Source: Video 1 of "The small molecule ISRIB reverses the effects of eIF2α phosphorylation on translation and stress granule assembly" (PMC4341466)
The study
The authors examine how ISRIB, a small molecule that acts on the integrated stress response, affects translation and stress granules in cultured mammalian cells. Stress granules are cytoplasmic, membrane-less assemblies of mRNAs, 40S ribosomal subunits, initiation factors and RNA-binding proteins.

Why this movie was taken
To follow stress granules in living cells after the drug is added. Human U2OS cells stably express G3BP-GFP (stress granule marker) and Dcp1-RFP (P-body marker); only the GFP channel is shown here, in green, as a single panel. The cells were treated with 200 nM thapsigargin, an ER stressor used to induce stress granules, for 40 min. Then 200 nM ISRIB was added to the well at t = 0 min. Images were taken on an epifluorescence microscope every 30 s; the file has 31 frames. No clock or scale bar is visible in the first and last frames, and the pixel size is not given.

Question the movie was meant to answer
What happens, if anything, to the distribution of G3BP-GFP in stressed cells after ISRIB is added, and over what time?

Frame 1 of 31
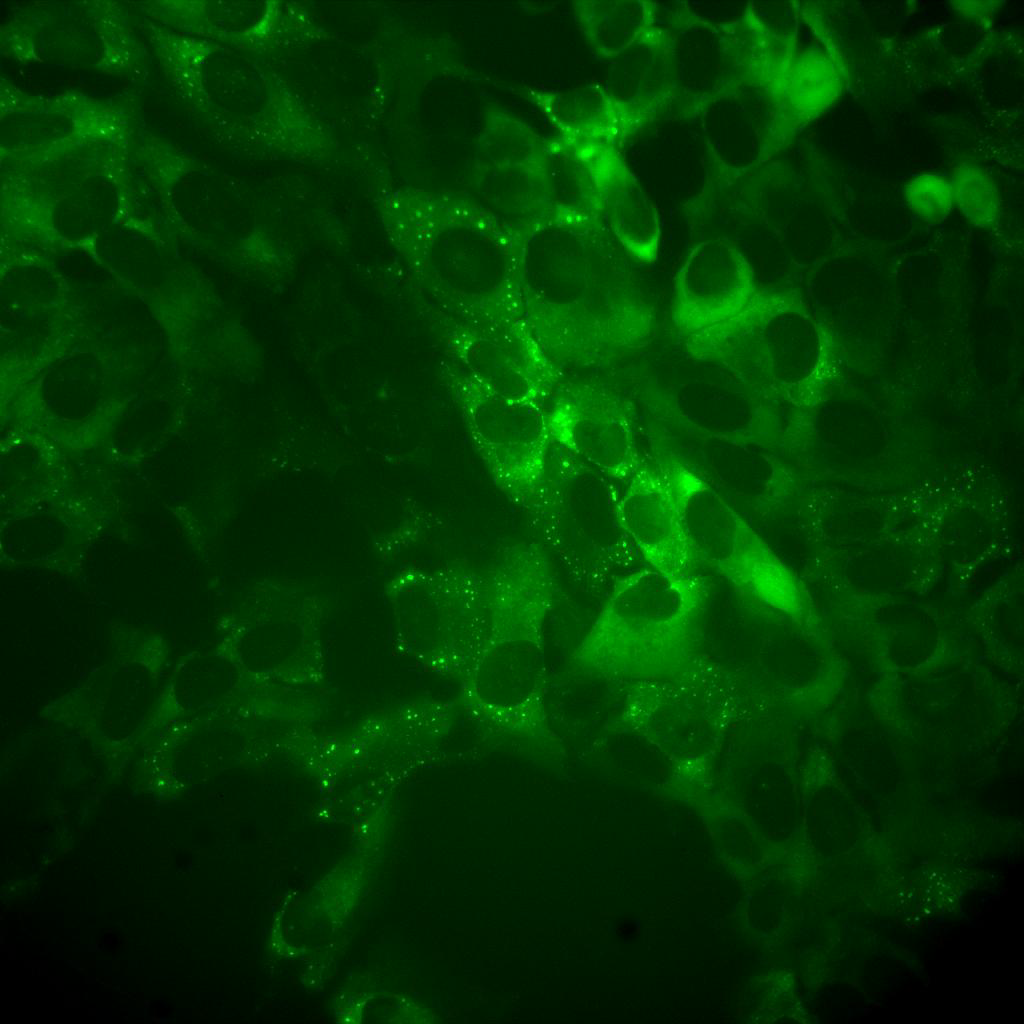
These U2OS cells are in an ER-stress response, with G3BP-GFP gathered into stress granules in many of them. Thapsigargin blocks the SERCA pump and drains ER calcium. From other work, this activates the kinase PERK, which phosphorylates eIF2α. Phosphorylated eIF2 then inhibits eIF2B, the exchange factor that reloads eIF2 with GTP, so less initiator tRNA reaches the 40S subunit. Ribosomes run off their mRNAs, and the exposed mRNAs, still carrying stalled initiation complexes, condense with G3BP. ISRIB is known to boost eIF2B activity despite eIF2α phosphorylation, so adding it asks whether granules already formed need a continuing initiation block or persist once built.

After 40 min of stress, the granule-bearing cells hold many small G3BP puncta scattered through the cytoplasm, often around the nucleus, over a diffuse pool of G3BP. Nuclei are dark because G3BP is mainly cytoplasmic. The response is uneven: some neighbours, including several bright ones, keep G3BP almost entirely diffuse, so reporter level alone does not decide granule formation. Those cells probably differ in stress strength or timing, though in thick or out-of-focus cells widefield blur could hide small granules. At this starting point ISRIB has had essentially no time to act, so this is the stressed baseline.

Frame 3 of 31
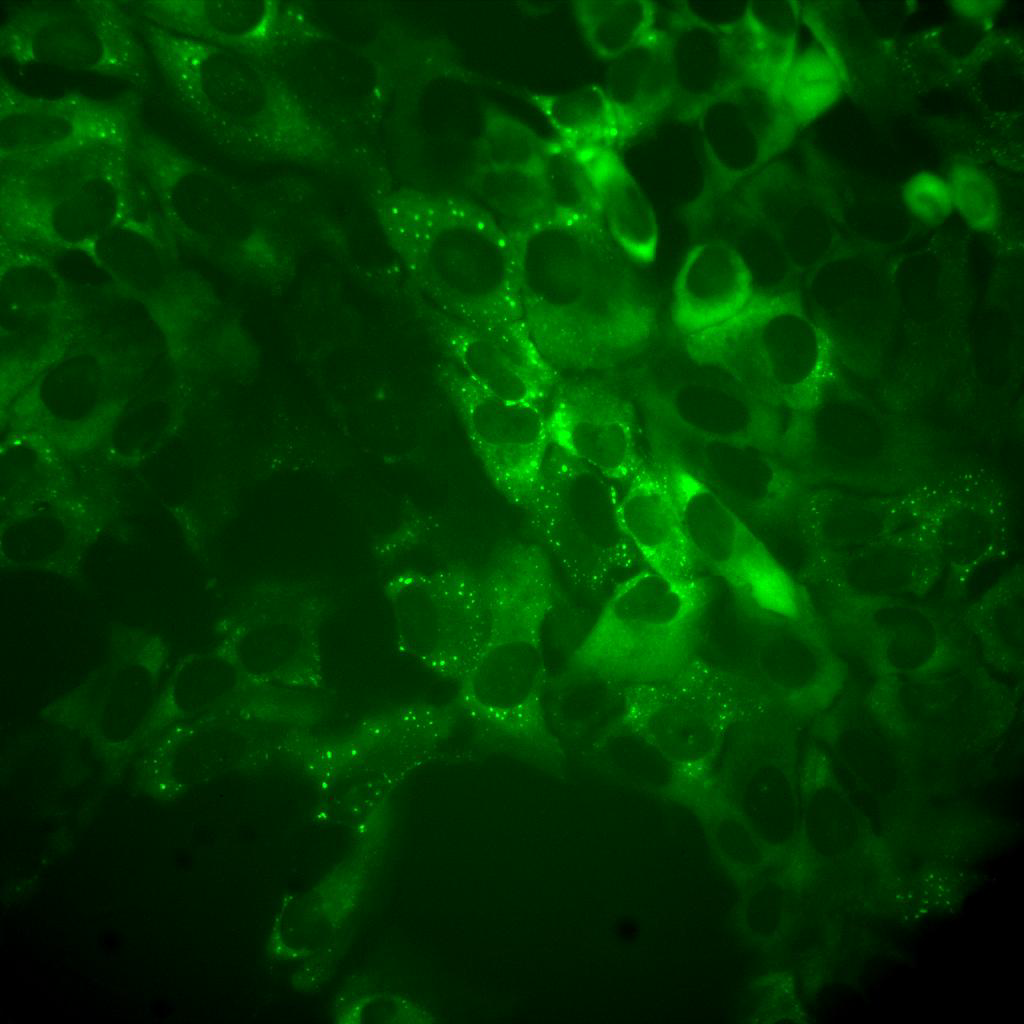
The stress granules are still intact about 1 min after ISRIB was added. The same G3BP puncta can be followed in the same cells, for example the granules around the large nucleus near the centre and those lining the edge of the cell-free gap, without a clear loss in number or rise in the diffuse G3BP pool. Fine puncta in cells at the upper right edge, already faintly present at the start, look a little crisper, which probably reflects a slight focus shift rather than new assembly.

This lag is expected even if ISRIB acts quickly. The drug must enter the cells and bind eIF2B, then enough eIF2-GTP and initiator tRNA complex must build up for 40S subunits to resume initiation. Only then could mRNAs be drawn back into polysomes and away from granules. So far, the frames cannot distinguish that delay from granules that are simply stable.

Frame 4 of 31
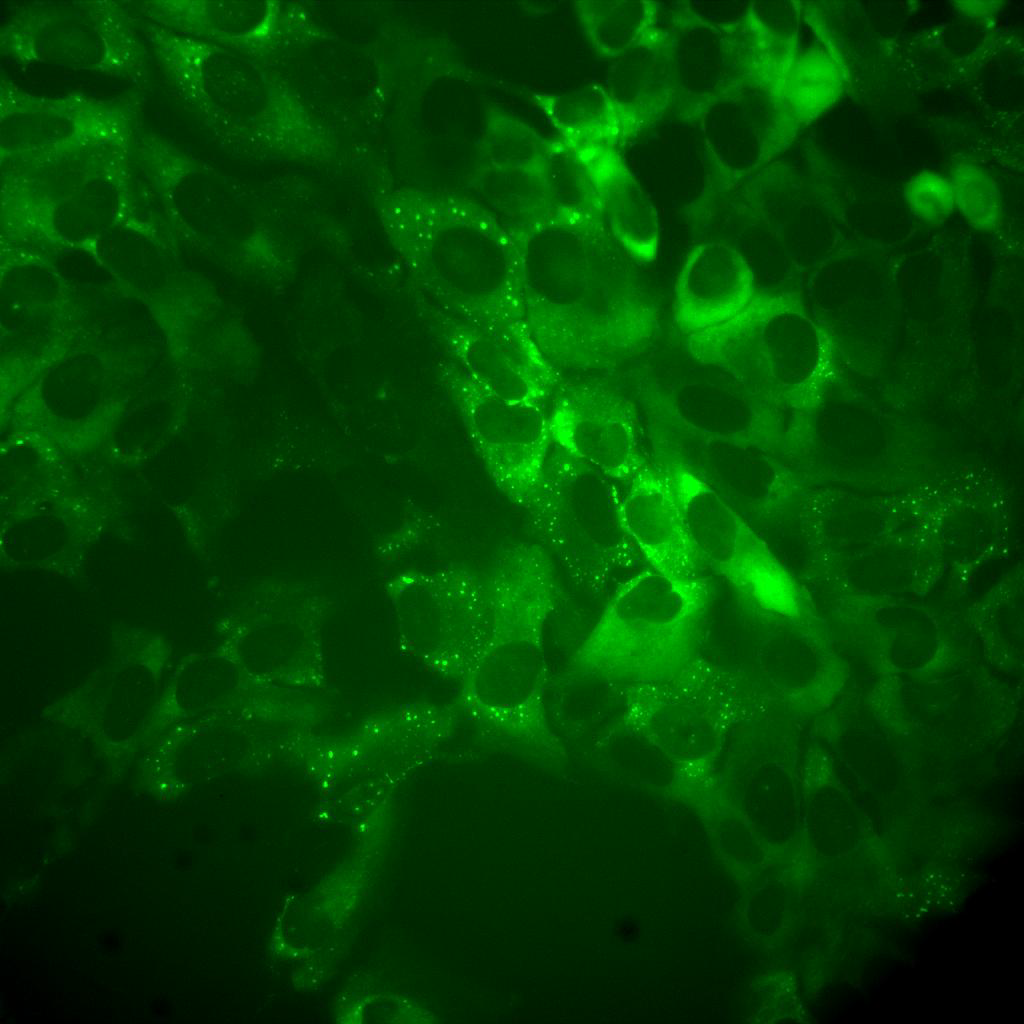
The stress granules are still holding about 1.5 min after ISRIB was added. The same G3BP puncta persist in the same cells, both around the central nuclei and along the cell-free gap, with no consistent loss or rise in the diffuse G3BP pool; the field brightens, but so do nuclei and the cell-free gap. The granules also keep nearly the same arrangement over these 30 s, with no clear fusion or splitting.

This steadiness need not mean that the granules are inert. In photobleaching studies of arsenite- or arsenate-stressed cells, G3BP1 exchanges between granules and cytosol with half-times from 2-3 s in U2OS cells [PMC4344486] to about 20-35 s [PMC5014549]. If that holds here, the puncta persist because G3BP entry still balances exit, probably because enough untranslated mRNA remains to bind it. Any drug-driven recovery of initiation has therefore not yet visibly tipped that balance, although eIF2B could already be more active, since this marker reports granule assembly rather than translation itself.

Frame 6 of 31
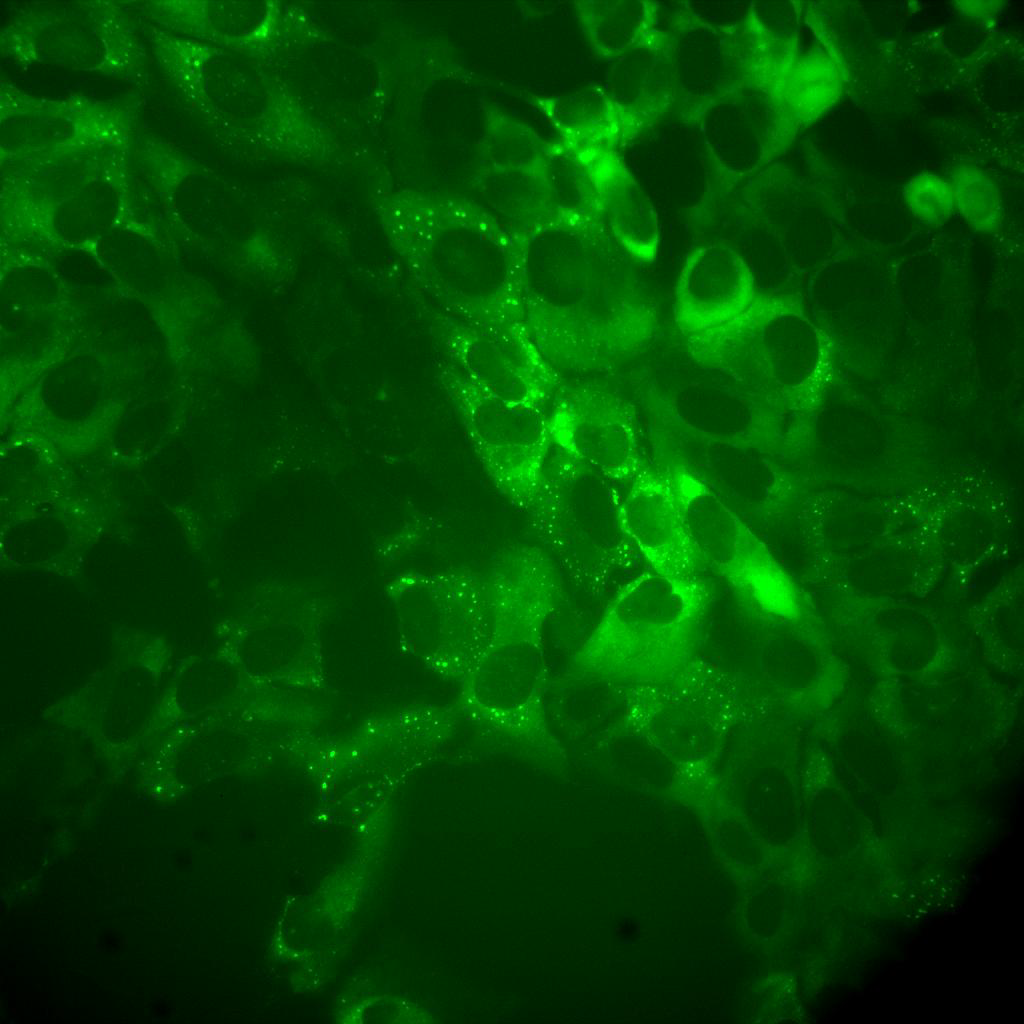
The stress granules still persist about 2.5 min after ISRIB was added, so any recovery of initiation has not yet visibly dispersed them. The same G3BP puncta remain beside the large central nuclei, along the cell-free gap and in the granule-rich cells toward the right edge. Puncta in the outermost cell at the lower right look fainter, but the diffuse G3BP there dims too because that cell lies at the dark edge of the field, so this is not convincing release.

If G3BP here exchanges within seconds to tens of seconds, as in other cells, its own mobility is unlikely to be what sets this delay. The slow step is probably upstream, in drug entry and rebuilding of initiation complexes, or in the mRNAs leaving the granules. Refilling a polysome may itself take minutes: at the 3 to 5 codons per second measured in living cells [PMC4889334], a ribosome needs a minute or two to translate an average coding sequence. Stable granules remain equally possible.

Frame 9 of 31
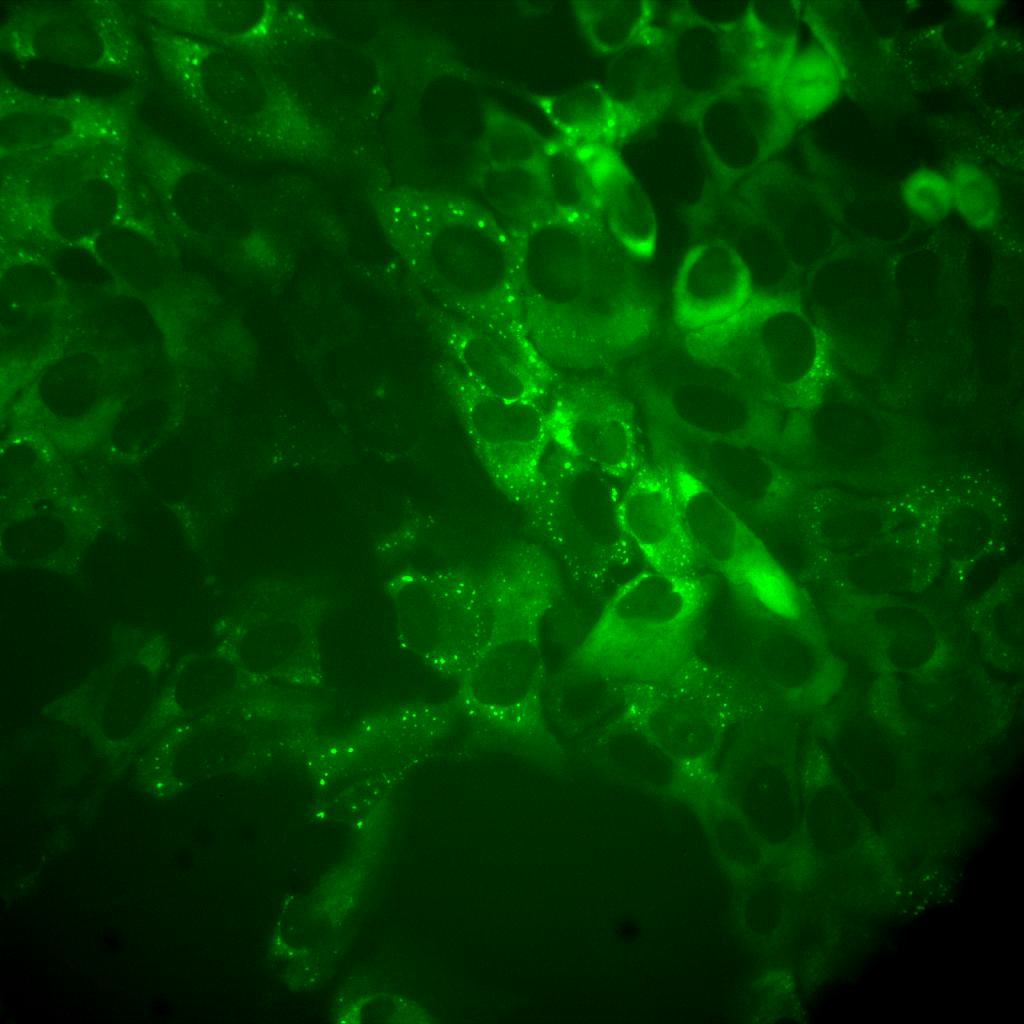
The stress granules have still not visibly dispersed about 4 min after ISRIB was added. G3BP puncta remain in the same cells beside the central nuclei, along the cell-free gap and toward the right edge, and together they keep about 95% of their starting contrast. Two neighbouring granules in the cell with the big central nucleus come into contact and round up into what looks like one body over these 90 s. The granules therefore still behave like soft, mobile condensates, although two that touch may be too close to resolve. Cells whose G3BP was diffuse at the start have not gained obvious granules.

The longer lag makes drug entry alone a less likely explanation, since a small molecule would probably reach eIF2B within minutes. Initiation may already be recovering while most granule mRNAs are still unengaged by ribosomes. Because many RNA and protein contacts hold a granule together, it could keep its shape until enough mRNA has left to weaken that network. That is a guess, and granules that persist without a continuing initiation block would look the same so far.

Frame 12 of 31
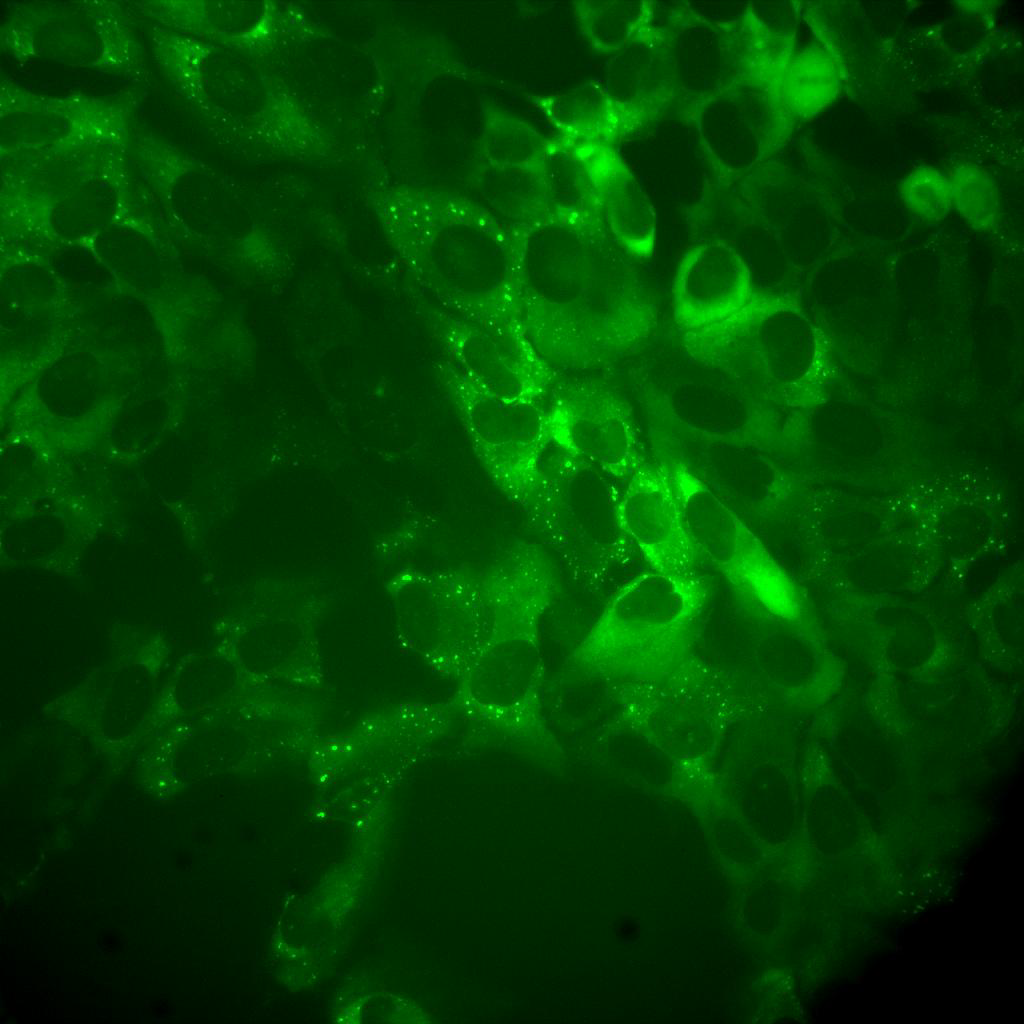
The stress granules still largely hold at about 5.5 min after ISRIB was added, but they have begun to lose G3BP. Across the field their contrast is now about a tenth below the starting level, lower than at any earlier time, and the weakening is clearest in the finer puncta. The larger puncta remain in the cell with the big nucleus near the centre, around its neighbours and along the cell-free gap. The diffuse G3BP pool shows no lasting rise.

If this weakening continues, it would fit mRNA leaving granules for ribosomes, with the smallest granules probably fading below detection first because they hold the least G3BP. Granules can still join: in the cell beside the cell-free gap, a small granule drifts up to a large one and merges with it or docks on it, while two other large granules move closer but stay apart. A joining of this kind needs no new assembly, so it does not argue against net loss. A slow loss of granule scaffold and granules that mostly outlast the initiation block both remain possible.

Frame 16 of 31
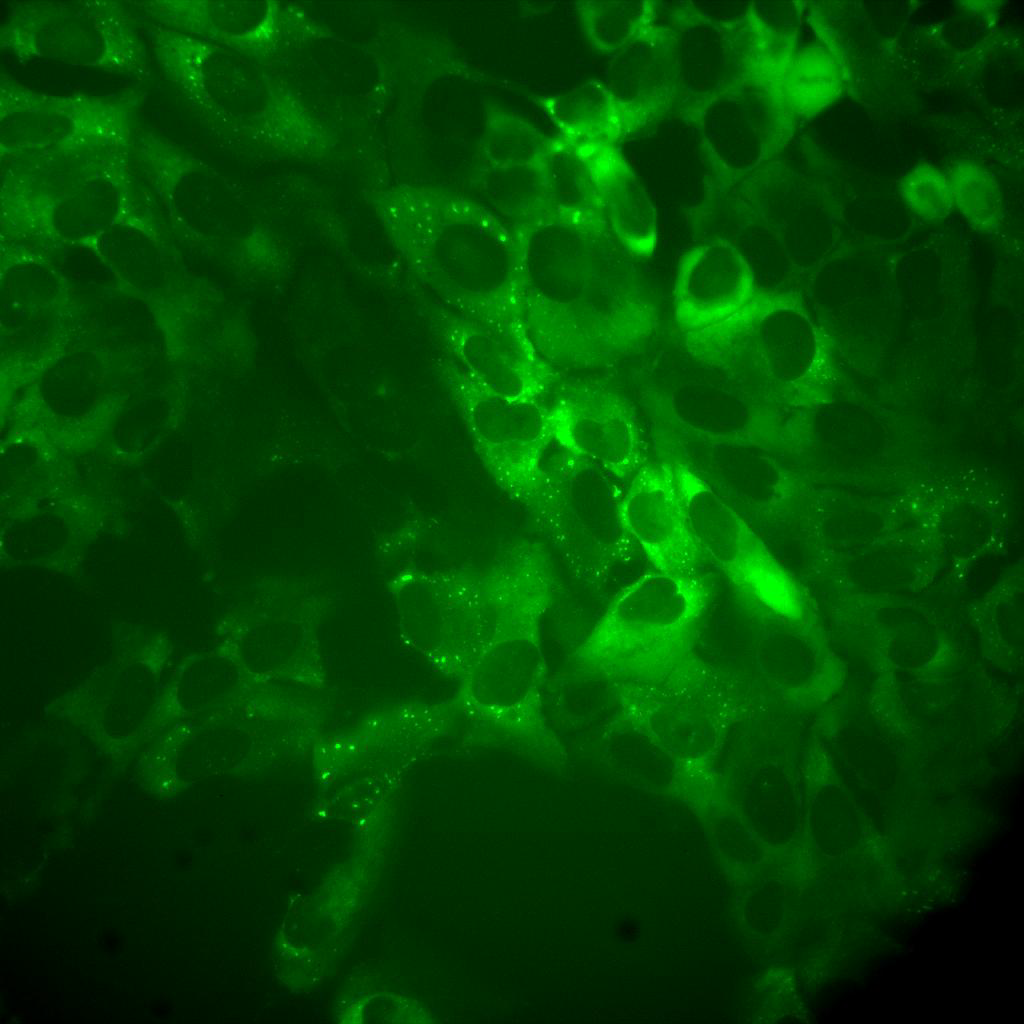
The stress granules are now clearly dissolving, about 7.5 min after ISRIB was added. Over these 2 min their contrast falls from nearly nine tenths to about two thirds of the starting level. Fine G3BP puncta fade in several separate places: the central group, the granule-rich cells near the right edge, the cells at the upper left and the dim cells beside the cell-free gap, which lose theirs fastest. Larger granules remain in the cell with the big central nucleus and over the nucleus of the gap cell. P-bodies imaged through Dcp1 in the same field stay equally sharp, so neither focus drift nor a general loss of condensates is a likely explanation.

Most puncta fade in place without fusing or moving away, as expected if G3BP exit now exceeds entry. Probably, restored eIF2B activity lets ribosomes re-engage granule mRNAs, thinning the RNA network that retains G3BP. The diffuse pool shows no clear rise, as expected if the granules held only about a tenth of a cell's G3BP, which is what their share of the signal suggests. This weakens the idea that these granules simply outlast the initiation block.

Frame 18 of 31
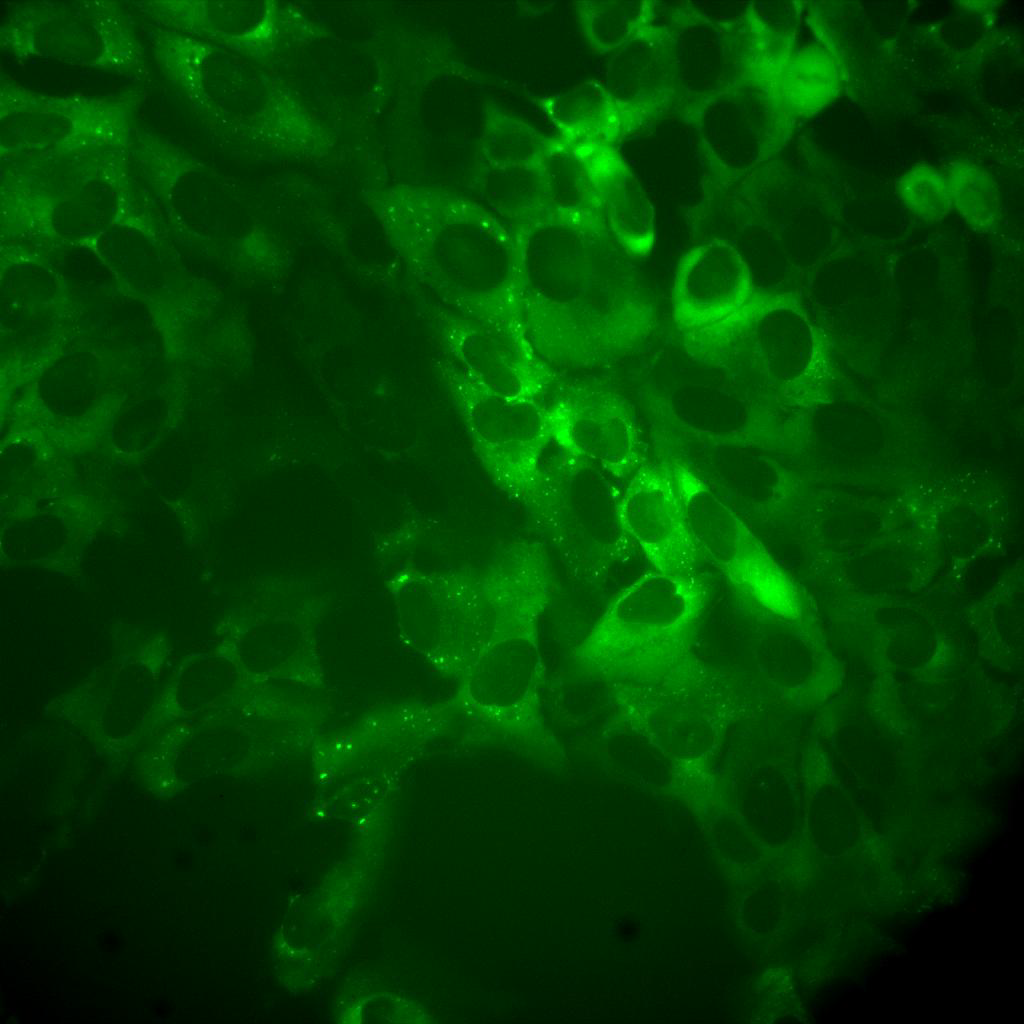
Stress granules are continuing to dissolve about 8.5 min after ISRIB was added, and the loss now reaches larger granules. Over this minute, G3BP puncta dim progressively around the lower nuclei of the central group, in the granule-rich cell below them and near the right edge. Granules in the cell with the big central nucleus also lose contrast, while the brightest ones along the cell-free gap remain compact. Neighbouring diffuse cytoplasm keeps most of its brightness, so bleaching alone would not explain this selective loss.

The granules shrink or fade where they sit, rather than merging first, which fits a steady net loss of G3BP and probably of the mRNA that retains it. Larger granules probably last longer because they hold more material, although cells may also differ in how far initiation has recovered. The sustained trend strengthens the case that these granules need a continuing initiation block, though without an untreated control, spontaneous recovery from stress cannot be excluded.

